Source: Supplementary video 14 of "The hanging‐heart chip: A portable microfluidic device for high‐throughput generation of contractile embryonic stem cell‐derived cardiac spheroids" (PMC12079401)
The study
The authors culture mouse embryonic stem cells (D3 line) as spheroids in hanging drops on a portable, pump-free microfluidic chip, let them differentiate towards heart muscle cells, and test how they respond to drugs.

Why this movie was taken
It belongs to a set of recordings made before and after isoproterenol at 0, 0.01 or 1 µM. By its caption this is the recording after 0.01 µM; nothing printed in the frames confirms the dose or the before/after state. For this test, spheroids were seeded at 30,000 cells/mL, cultured for 12 days and exposed to the drug for 10 min on the chip. Single panel, transmitted light, no fluorescent marker; one spheroid in a drop hanging from a round through-hole of the chip (designed diameter 2 mm). The methods give a camera rate of 25 frames/s; no clock or scale bar is visible in the frames supplied, and playback speed is not stated.

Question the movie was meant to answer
Does the spheroid move during the recording after the drug, and if so, where, how often and how regularly?

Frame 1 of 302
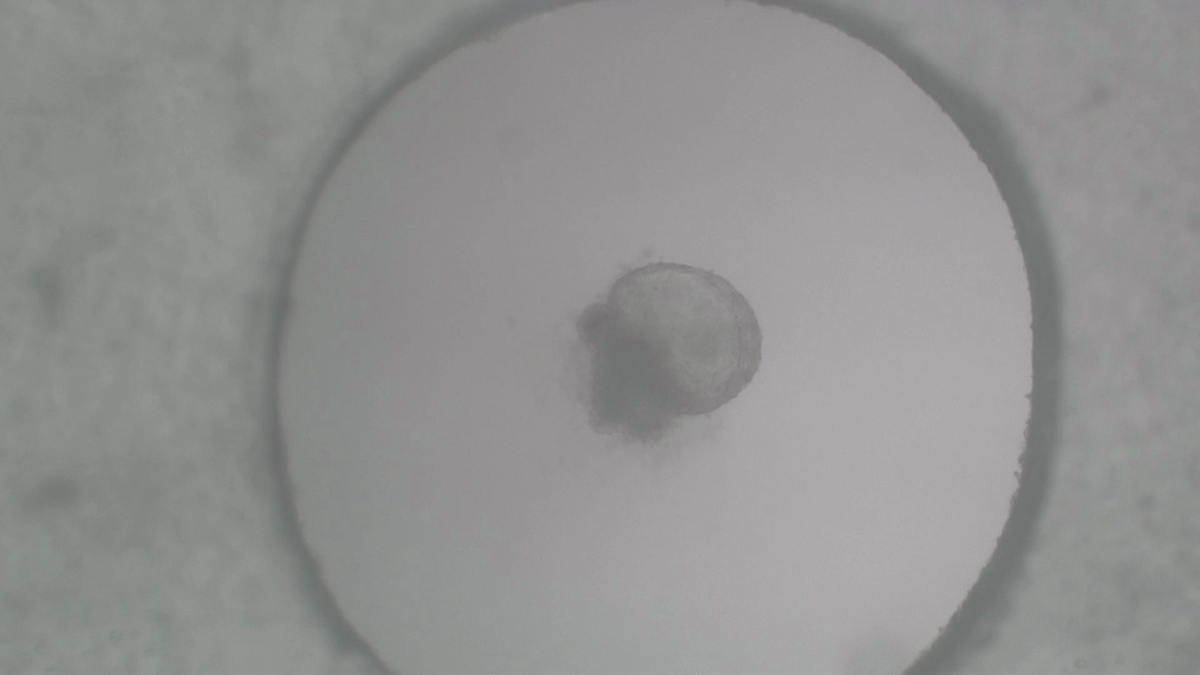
The spheroid is an embryoid body: D3 stem cells that clumped in a hanging drop and, over 12 days, have been differentiating into a mixture of tissues, hopefully including heart muscle. It has developed unevenly. One part is a translucent, rounded lobe about 0.4 mm across, if the hole is its designed 2 mm, with a distinct rim around a paler interior. That looks like a cell wall around a fluid-filled cavity, as in cystic embryoid bodies, though one focal plane cannot prove it. Against one side sits a dense, irregular mass that blocks more light, probably thicker packed tissue, with hazy fringes that may be loose or dead cells or simply out of focus.

In embryonic stem cell-derived heart muscle generally, pacemaker-like cells depolarise spontaneously, gap junctions spread the excitation, and calcium entry triggers sarcomere shortening. Isoproterenol activates beta-adrenergic receptors, raising cAMP and PKA activity, which usually speeds and strengthens beating if the cells have matured enough to respond. A contracting patch should tug the thin wall or the dense mass repeatedly, whereas drop drift would carry everything together.

A single still cannot show whether the spheroid is beating, and no marker identifies cardiomyocytes; its intact, smooth outline shows only that the lobe holds together at the start.

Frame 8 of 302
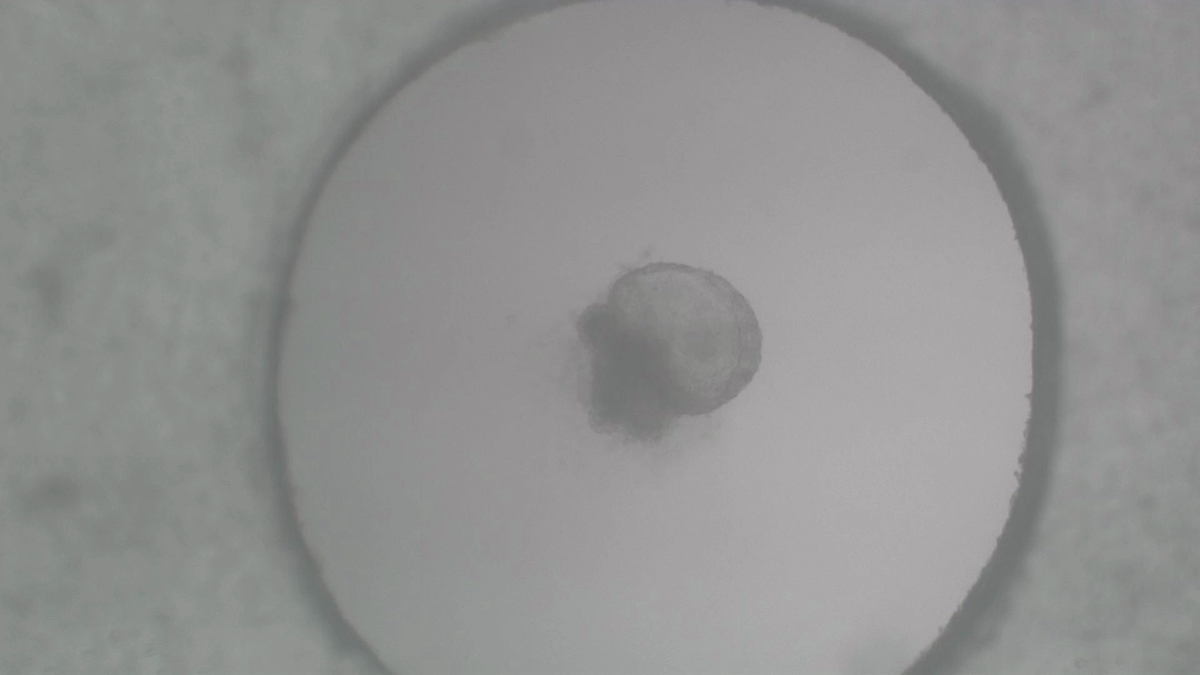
The spheroid completes no contraction over these seven frame steps. The thin wall of the translucent lobe and the borders of the dense mass stay within about a quarter of a micrometre to half a micrometre of their places, and any stirring of the dense mass's edge at the last frame is too small to call. The lobe's inner contour looks slightly crisper, but no edge is displaced, so this is image quality rather than tissue shortening.

Every sixth frame of the file repeats the one before, which fits 25 camera frames per second played at 30, so this covers only about 0.23 s. Beating mouse embryoid bodies commonly contract about once to a few times per second and relax in between, so any heart muscle here could simply be resting between beats. This stillness says nothing yet about the isoproterenol response, but it does give a resting shape against which a later tug can be judged.

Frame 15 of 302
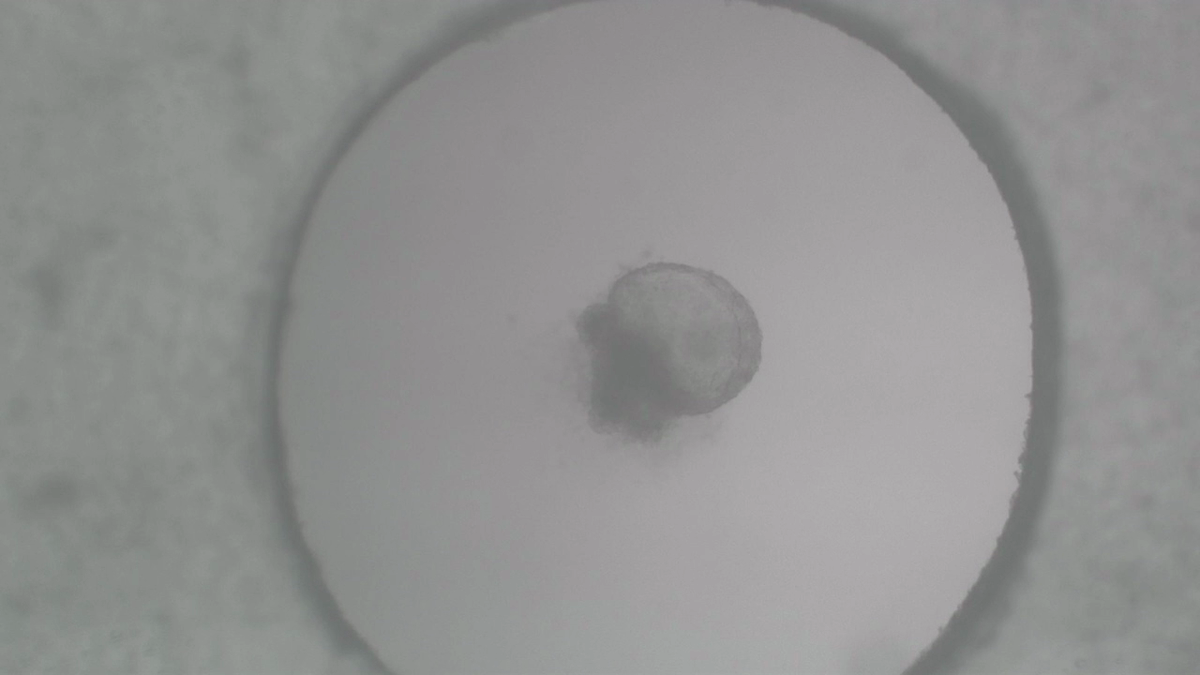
The spheroid gives its first twitch. Around frame 10 the ragged outer border of the dense mass, close to where it meets the lobe on the side away from the small knob, is pulled inward by roughly 2-3 µm and springs back before frame 15. The far wall of the lobe is nudged outward by well under a micrometre at the same moment, while the rim of the hole stays put. Because the movement is so small and brief, the frames at either end look identical.

The border shortens within about 0.1 s and recoils within about 0.2 s. That speed fits striated muscle driven by a calcium pulse and is too fast for smooth muscle or for the drop shifting, so a patch of heart muscle in or beside the dense mass is the likeliest source. The lobe probably moves passively, as tissue and fluid beside the contracting patch are displaced. One twitch gives a site but not a rate, and without a matched pre-drug recording it cannot be attributed to isoproterenol.

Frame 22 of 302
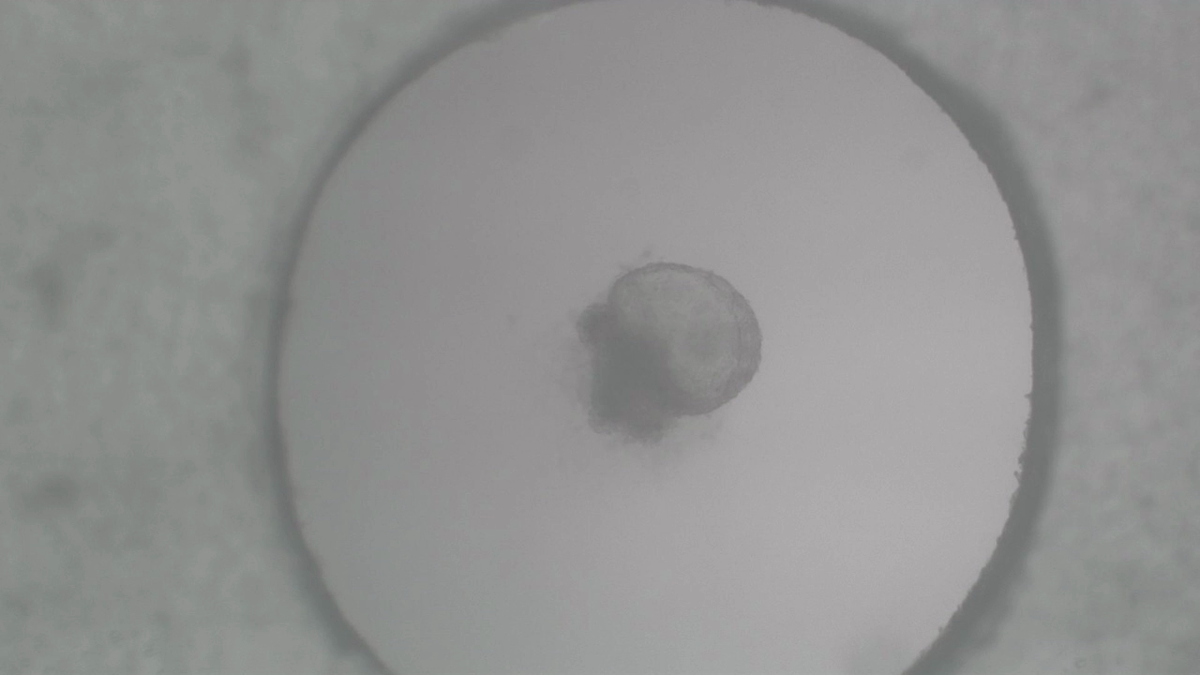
The spheroid rests between beats. The border of the dense mass that had just twitched is back in its relaxed place, and the lobe's wall and inner contour stay with it. The slight softening at the edge of the dense mass is no larger than image variation, so I don't count it as muscle shortening.

The recoil is complete, so the contracting cells have let go: in heart muscle generally, calcium is pumped back into the stores and out of the cell, the sarcomeres release, and the stretched passive tissue returns the patch to length. During such a pause, pacemaker-like cells normally drift back toward threshold. About 0.4 s has now passed since the first twitch peaked, if the camera rate is 25 frames/s, which makes any regular rhythm slower than about 2.5 beats per second.

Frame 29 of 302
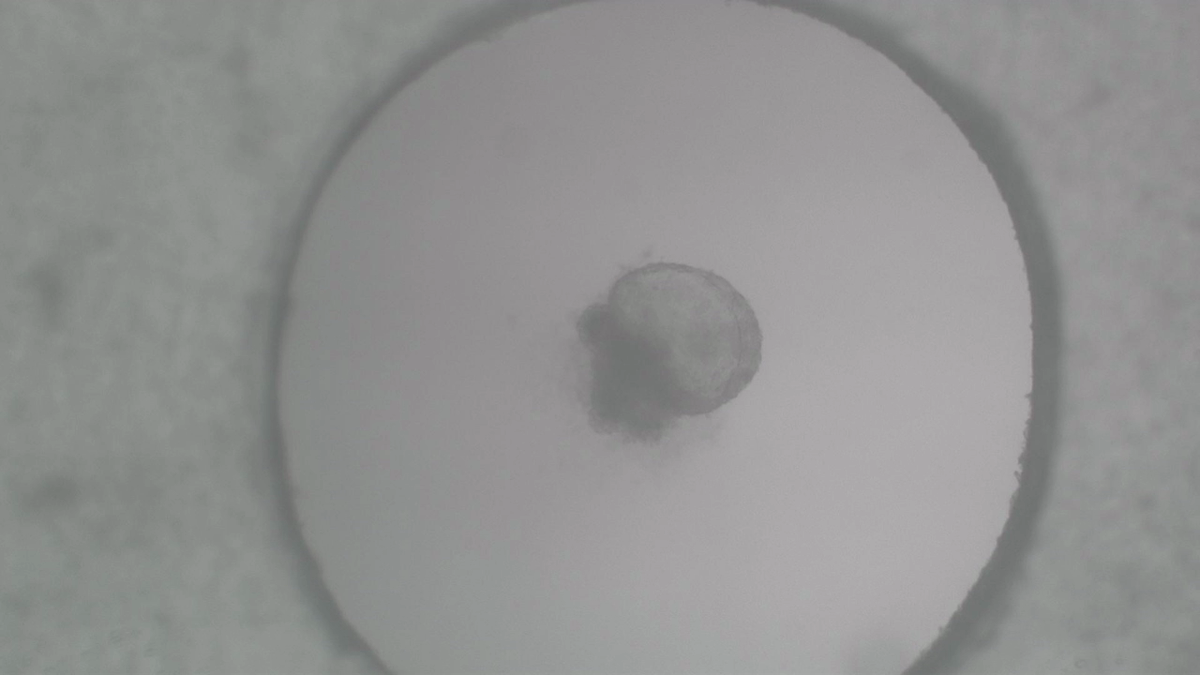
The spheroid beats a second time, and this frame catches it just past the peak. The same border of the dense mass is drawn inward again at about frame 28 and has only begun to recoil, by roughly the same couple of micrometres as before. The small knob at the lobe's shoulder moves much less.

The two beats are about 0.6 s apart, or about 1.6 per second if the camera rate is 25 frames/s. A repeat at the same place, with the same quick pull and recoil, is what a patch of coupled heart muscle would do when a pacemaker fires and gap junctions carry the excitation across it. The fading and sharpening of texture elsewhere is a separate matter: faint light bands roll across the empty drop as well at about 1.1 per second, so they do not report contraction. Two beats cannot yet show regularity, and the rate alone does not show whether isoproterenol has sped it.

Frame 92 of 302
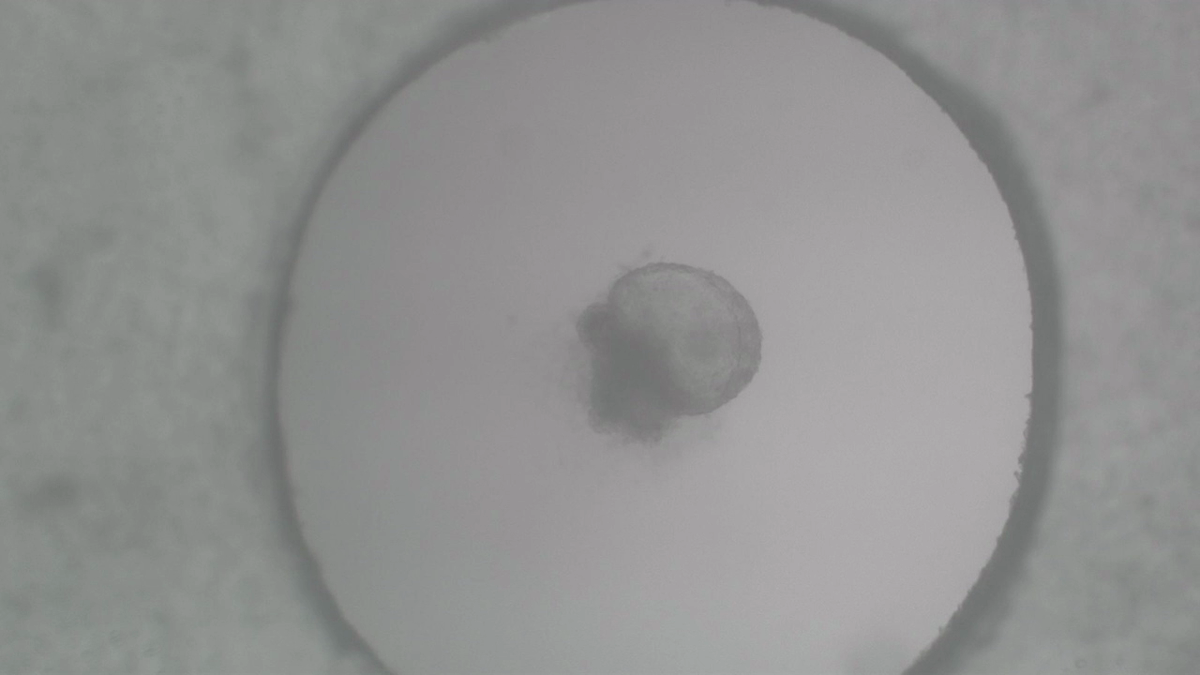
The spheroid has kept beating and is now back at rest, about 3 s into the recording. Since the last view it has twitched three more times, at about frames 47, 65 and 85, always at the same border of the dense mass beside the lobe, each time by a similar few micrometres and with full recoil. The lobe itself neither narrows nor is drawn into the mass.

The beats follow each other every 0.60-0.64 s, a difference no larger than one camera frame. That evenness, together with the fixed site, argues for one dominant pacemaker driving a single connected patch rather than several independent clusters, each with its own rhythm. The dense mass looks slightly paler here, but neighbouring frames flicker as much, so I don't read that as shortening. The excursion is tiny beside a body about 0.5 mm across, probably because few cells contract or because most of their work goes into deforming passive tissue around them.

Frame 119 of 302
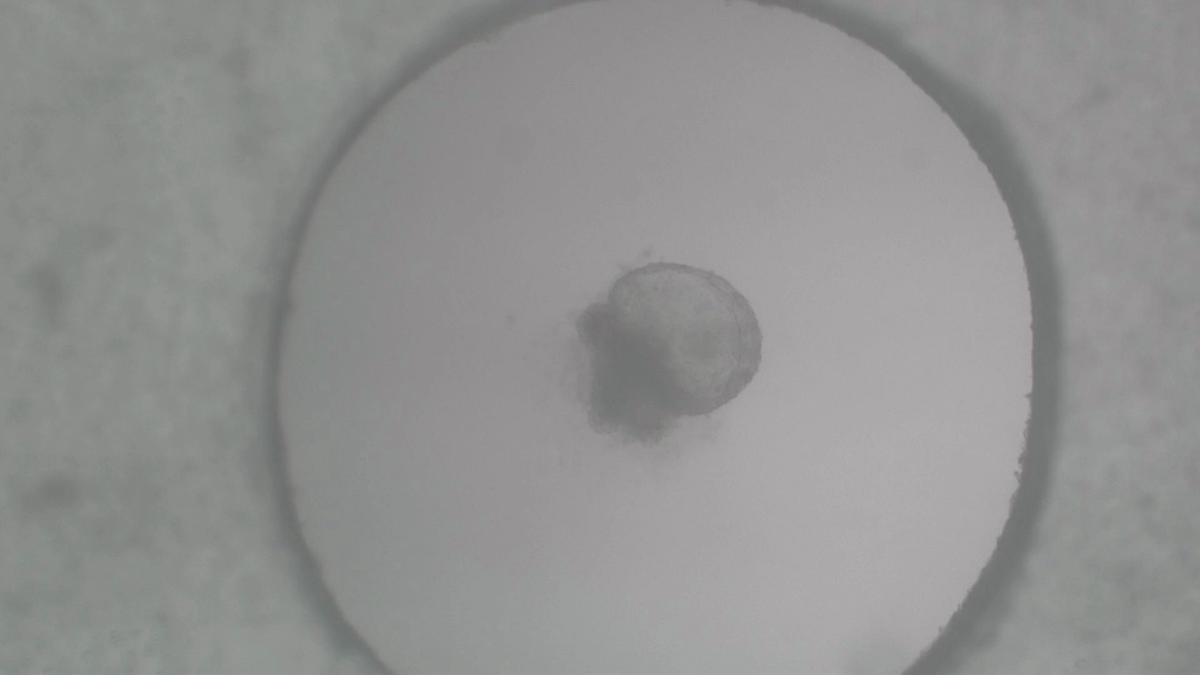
The spheroid is resting between beats, about 3.9 s into the recording, after one further twitch at about frame 103. The border of the dense mass pulled in and recoiled as before, 0.60 s after the previous beat. At this frame it is fully relaxed and the next beat is nearly due.

The tissue therefore spends roughly two thirds of each cycle relaxed. Complete relaxation every time suggests that the cells clear their calcium well before the next discharge, with no sign of beats fusing or of a growing sustained shortening that would draw the two parts together. The presumed cavity also keeps its outline and wall thickness, so it is not losing fluid. Stimulation of beta-adrenergic receptors would normally shorten both the pause and the relaxation, but judging either needs the same spheroid before the drug.

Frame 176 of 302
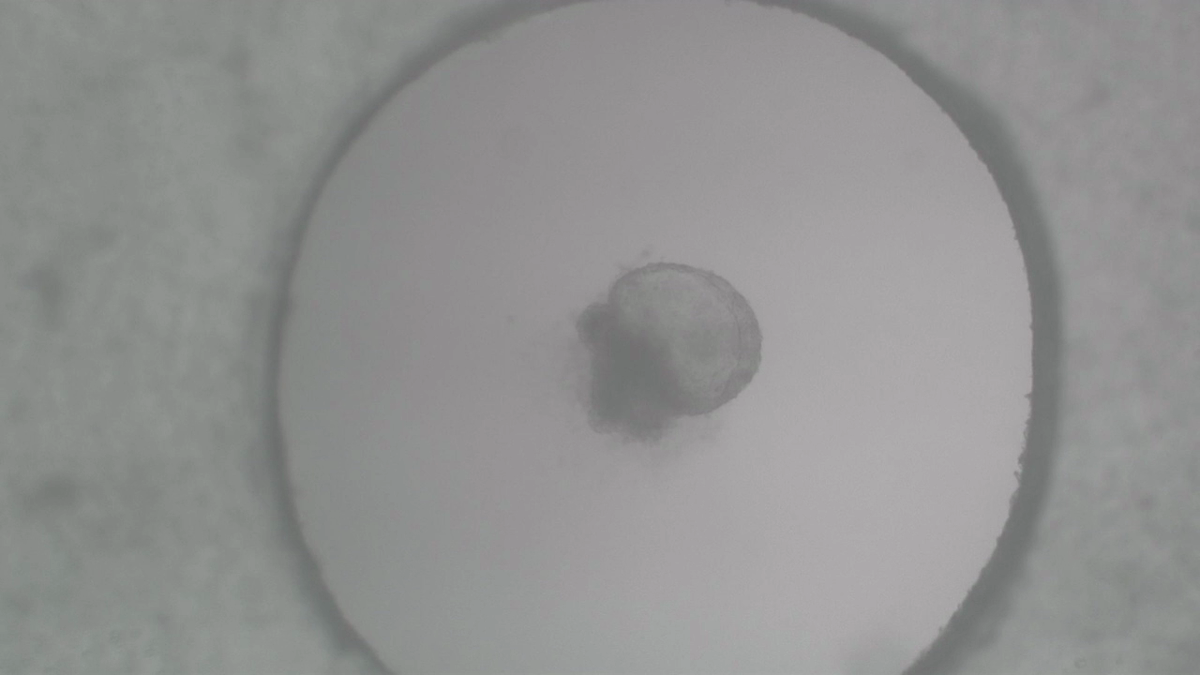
The spheroid is caught on the upstroke of a beat, about 5.8 s into the recording, after three complete beats since the last view, at about frames 122, 140 and 159. The rhythm holds at 0.60-0.64 s per beat.

During each beat the dense mass deforms most where its ragged border meets the lobe, by about 3 µm. Its flank beside the knob moves slightly toward the middle of the body, and the far wall of the translucent lobe bulges outward by about 0.4 µm. The parts move in different directions, so this is internal shortening rather than the whole body being rocked in its drop. The lobe probably follows as the contracting patch pushes tissue or cavity fluid toward its free wall, although a little contraction inside the lobe's own wall cannot be excluded. The lobe keeps its resting diameter and wall thickness, so the presumed cavity shows no sign of leaking.

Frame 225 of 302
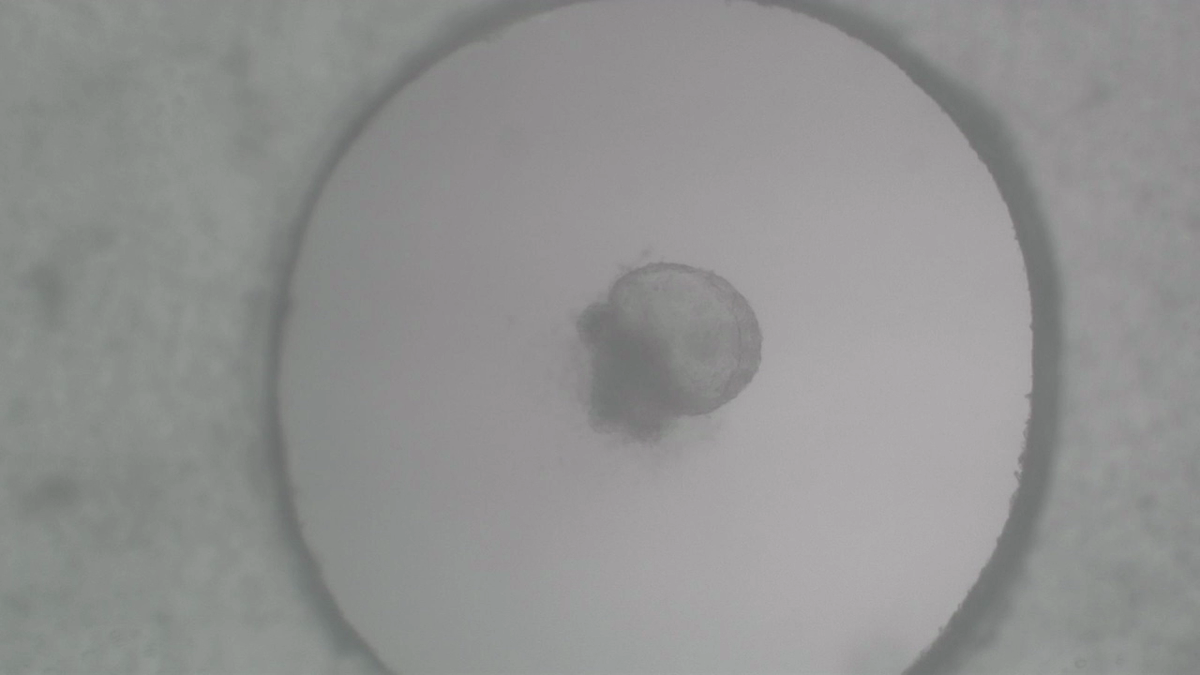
The spheroid goes on beating and is at rest in this frame, about 7.5 s into the recording. The beat already under way peaked at about frame 177, and two more followed at about frames 196 and 215, each 0.60-0.64 s after the one before and each about as strong. No beat is skipped or added.

That makes about 1.6 beats per second. For comparison, electrode recordings of embryoid bodies from a D3-derived line averaged 3.9 per second at day 14-16 and 5.7 under 1 µM isoprenaline, the same drug (PMC3732289). The present rhythm is slower than either, though those bodies were older and held on electrodes, and temperature alone can change pacing a great deal. A slow, steady rate does not suggest strong adrenergic drive, but a modest response cannot be ruled out without this spheroid's own pre-drug rate.

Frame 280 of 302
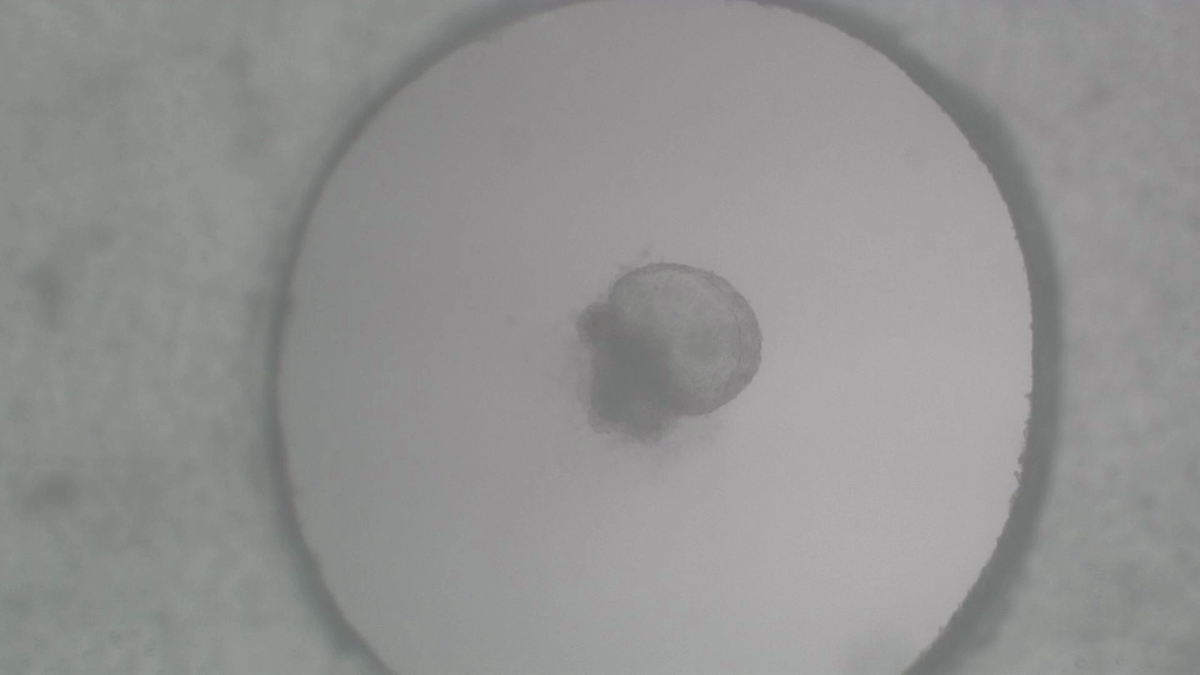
The spheroid is between beats again, about 9.3 s into the recording, after three more twitches at about frames 233, 254 and 272. The intervals are 0.60, 0.68 and 0.60 s. The one slightly longer pause is only a frame or so outside the usual spread, so it is hardly an arrhythmia.

Besides beating, the whole body has been turning very slowly in its drop, by about 0.4 degrees since the start, while the rim of the hole has stayed still. This steady creep is much slower than the beats and moves the lobe and the mass together, so it is more likely drop currents or settling than muscle.

Isoproterenol modulates beating but does not create it: cAMP speeds pacemaker cells that already fire and strengthens cells with working sarcomeres. The rhythm seen here shows that at least some cells have both a pacemaker and a contractile machinery, so the drug had something to act on, if those cells carry beta-adrenergic receptors.

